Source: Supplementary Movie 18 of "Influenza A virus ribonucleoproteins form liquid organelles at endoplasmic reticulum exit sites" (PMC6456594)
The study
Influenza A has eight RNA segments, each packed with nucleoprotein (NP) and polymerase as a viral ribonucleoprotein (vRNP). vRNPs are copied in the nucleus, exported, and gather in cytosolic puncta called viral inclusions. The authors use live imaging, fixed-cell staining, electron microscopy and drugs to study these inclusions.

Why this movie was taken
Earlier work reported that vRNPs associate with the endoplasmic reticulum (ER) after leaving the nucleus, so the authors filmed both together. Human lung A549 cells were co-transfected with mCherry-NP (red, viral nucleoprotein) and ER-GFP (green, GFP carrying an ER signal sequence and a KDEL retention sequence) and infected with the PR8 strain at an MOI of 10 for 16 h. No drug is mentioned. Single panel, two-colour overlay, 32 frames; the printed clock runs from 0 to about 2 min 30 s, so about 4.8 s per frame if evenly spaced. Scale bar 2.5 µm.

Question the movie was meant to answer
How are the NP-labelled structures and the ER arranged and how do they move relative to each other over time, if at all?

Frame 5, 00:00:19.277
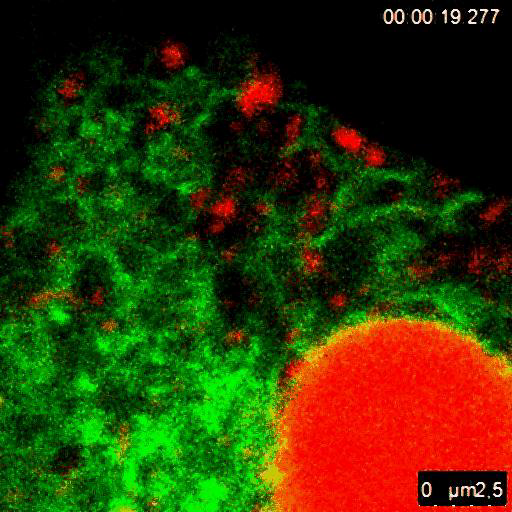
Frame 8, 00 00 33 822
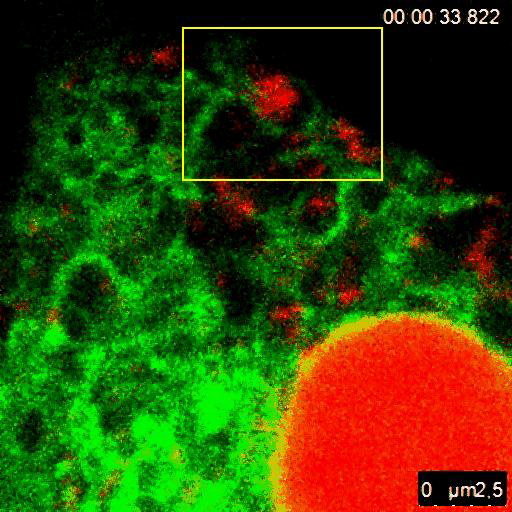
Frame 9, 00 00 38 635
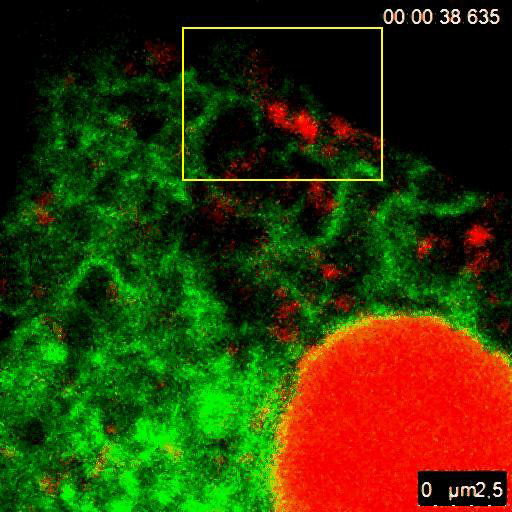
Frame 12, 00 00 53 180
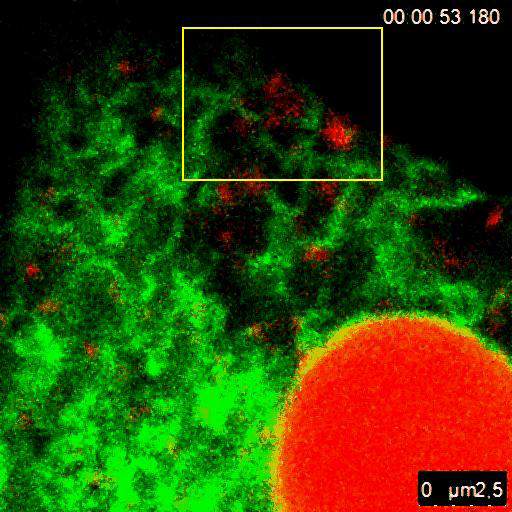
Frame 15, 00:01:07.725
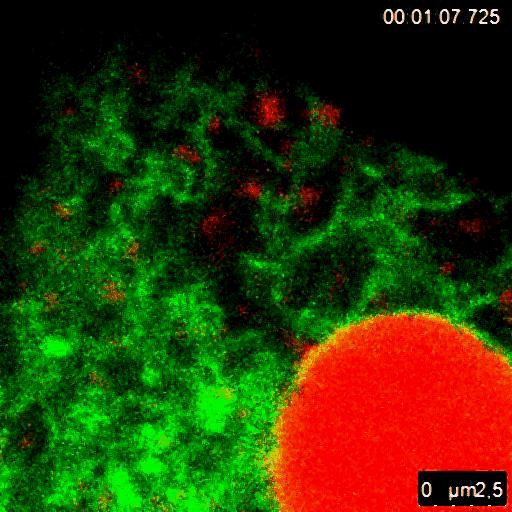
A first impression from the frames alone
An edge inclusion divides, coalesces and divides again within about 25 s beside bending ER, with NP apparently passing to its neighbour. Seen: one rounded NP body (frames 7-8) becomes two touching bodies (9), then one compact body (10), a stretched ragged mass reaching the neighbour (11), and two separate masses (12-13). The compact mass ends up at the neighbour's site. An ER strand curves around the adjacent NP-poor space, and ER signal lies between the masses at the end. Established: solid aggregates do not normally coalesce and divide reversibly in seconds, whereas liquid condensates and loosely held vesicle clusters can. Inference: material is exchanged between inclusions, and nearby ER may pull on or partition them. That would mean vRNP sets mix between inclusions, which matters for genome assembly. Passage through the focal plane is the main alternative.

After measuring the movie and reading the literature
Flu protein clumps touch, stretch and separate again
In one event at the edge of one flu-infected cell, a clump of viral protein changes shape, appears to touch its neighbour and parts from it within about half a minute, which fits merging and splitting already reported for these clumps, but the single-plane film does not show that material changed hands or that the endoplasmic reticulum pulled them apart.

First, what could not be tested: one optical plane every 4.8 s cannot prove that two inclusions joined or exchanged NP, and one event cannot show that ER acts on them. The two tests that were possible do not establish the stronger claims.

The event is in the pixels, once, in one cell. Near the cell margin a roughly 1.3 µm NP-rich body (frames 7-8) becomes two still-joined lobes (9), one compact body (10), a mass bridged to its neighbour (11) and two masses with a clear gap (12-13). "Divides" is too strong for frame 9. The neighbour site is already occupied in frames 4-10, so the moving mass does not simply end up there.

Did NP pass across? In favour, the bleach-corrected total is steady over frames 9-11, and between 10 and 11 one side loses about what the other gains, whichever of five cuts is used; 0 of 41 chance pairs of isolated inclusions did that, by a criterion set afterwards. Against, isolated inclusions change by as much in 5 of 36 steps, the neighbour only returns to its frame 7 level and then falls again, and the total drops by 24% and 19% as the bodies part. Movement through the focal plane explains these swings well.

Does ER divide them? A strand curves round the NP-poor space. In the middle third between the bodies, ER is above the 95th percentile of red-matched chords in 0 of 4 separated frames. The highest green anywhere between them is more suggestive (percentiles 0.84-0.89 in 3 of 4 frames), but this is not beyond chance. A role for ER is not excluded.

The behaviour is expected. Fusion, fission or transfer is author-marked in 2 of 3 untreated movies opened, and in Fig. 2 and Supplementary Fig. 1. Splits and merges were about seven to ten times rarer under nocodazole, in an unmatched movie.

The source paper prints these frames in Fig. 5b as a single moving particle and comments only on movement matching the ER; with the neighbour already there, that reading is not unique. The nearest paper, from 2023, states that inclusions fuse, divide and slide on the ER and suggests that this aids vRNP exchange. A 2020 paper shows ER tubules marking division of other granules. What is left as new is one unproven example.

Judgement: true contact and deformation about 65%; appreciable NP transfer about 30%; ER-driven division about 10%.

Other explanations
1. Passage through the focal plane, or overlap without joining. For: total drops 24% and 19%; 45% of red objects in frames 1-18 have no overlap with any object in the next frame, 36% with a 9 px tolerance window; isolated inclusions vary as much. Against: steady total in frames 9-11, clear bridge in frame 11. About 30-35% as the main cause.
2. One moving particle, as the arrows of Fig. 5b mark it. For: the authors' choice. Against: the neighbour site is already occupied and a second mass remains on the original side in frames 12-13. About 15%.
3. A loosely held vesicle cluster rearranging instead of a liquid drop. For: EM in the source shows vesicles inside inclusions; ragged shapes in frames 11-12. Not separable here, and compatible with the main explanation.
4. ER pulls on or cuts the inclusion. For: ER visible between the bodies in frames 12-13. Against: 0 of 4 separated frames above the 95th percentile. About 10%.
5. Mis-linked identities. In Movie 25 thinned to 4.9 s, 57 of 1976 to 281 of 1984 completed links disagreed with the 0.326 s chains (3-14%), and 26-32% of links could not be checked. Different microscope and label; touching pairs will be worse.

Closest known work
Nearest: PMC10695400 (2023, opened by passages). Abstract: liquid viral inclusions 'interact with the ER to fuse, divide, and slide'; the text suggests ER facilitates fusion/fission, likely promoting vRNP exchange. Same behaviour and inference, with Rab11a rather than NP labelled. Left as new: only one unproven example of contact-and-part exchange between two named inclusions in the NP channel.
PMC6456594 (source, opened): fusion, fission, exchange; the same frames printed as a moving particle.
PMC10088059 (2020, opened by passages): ER tubules mark where P-bodies and stress granules divide; different granules, scored systematically.
PMC8136845 (opened by passages): restates collision of Rab11a vesicles or exchange between inclusions as a route to genome assembly.
PMC6946661 (not opened, abstract opening only): volumetric light-sheet imaging of Rab11A and vRNA.

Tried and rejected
Alternating focal planes: no sign. Bleaching as the cause of the loss in frames 12-13: loss exceeds the fit. Saturation: negligible. ER enrichment at the gap: not found with red-matched chords, 0 of 4 frames; the looser maximum along the chord was higher (0.84-0.89 in 3 of 4), which is against my reading but not beyond chance. My first draft said ER was nearly absent from the gap in frames 14-15; that holds for the middle third (0.15, 0.05) but not for the whole chord. Transfer null with isolated inclusions: changes as large in 5 of 36 steps, or 2 of 13 for those starting above 900 units; balanced pairs 0 of 41, the one result in favour. Mis-linking in Movie 25: low on average, not decisive for touching pairs. Split/merge rate against nocodazole: expected direction, unmatched movies.

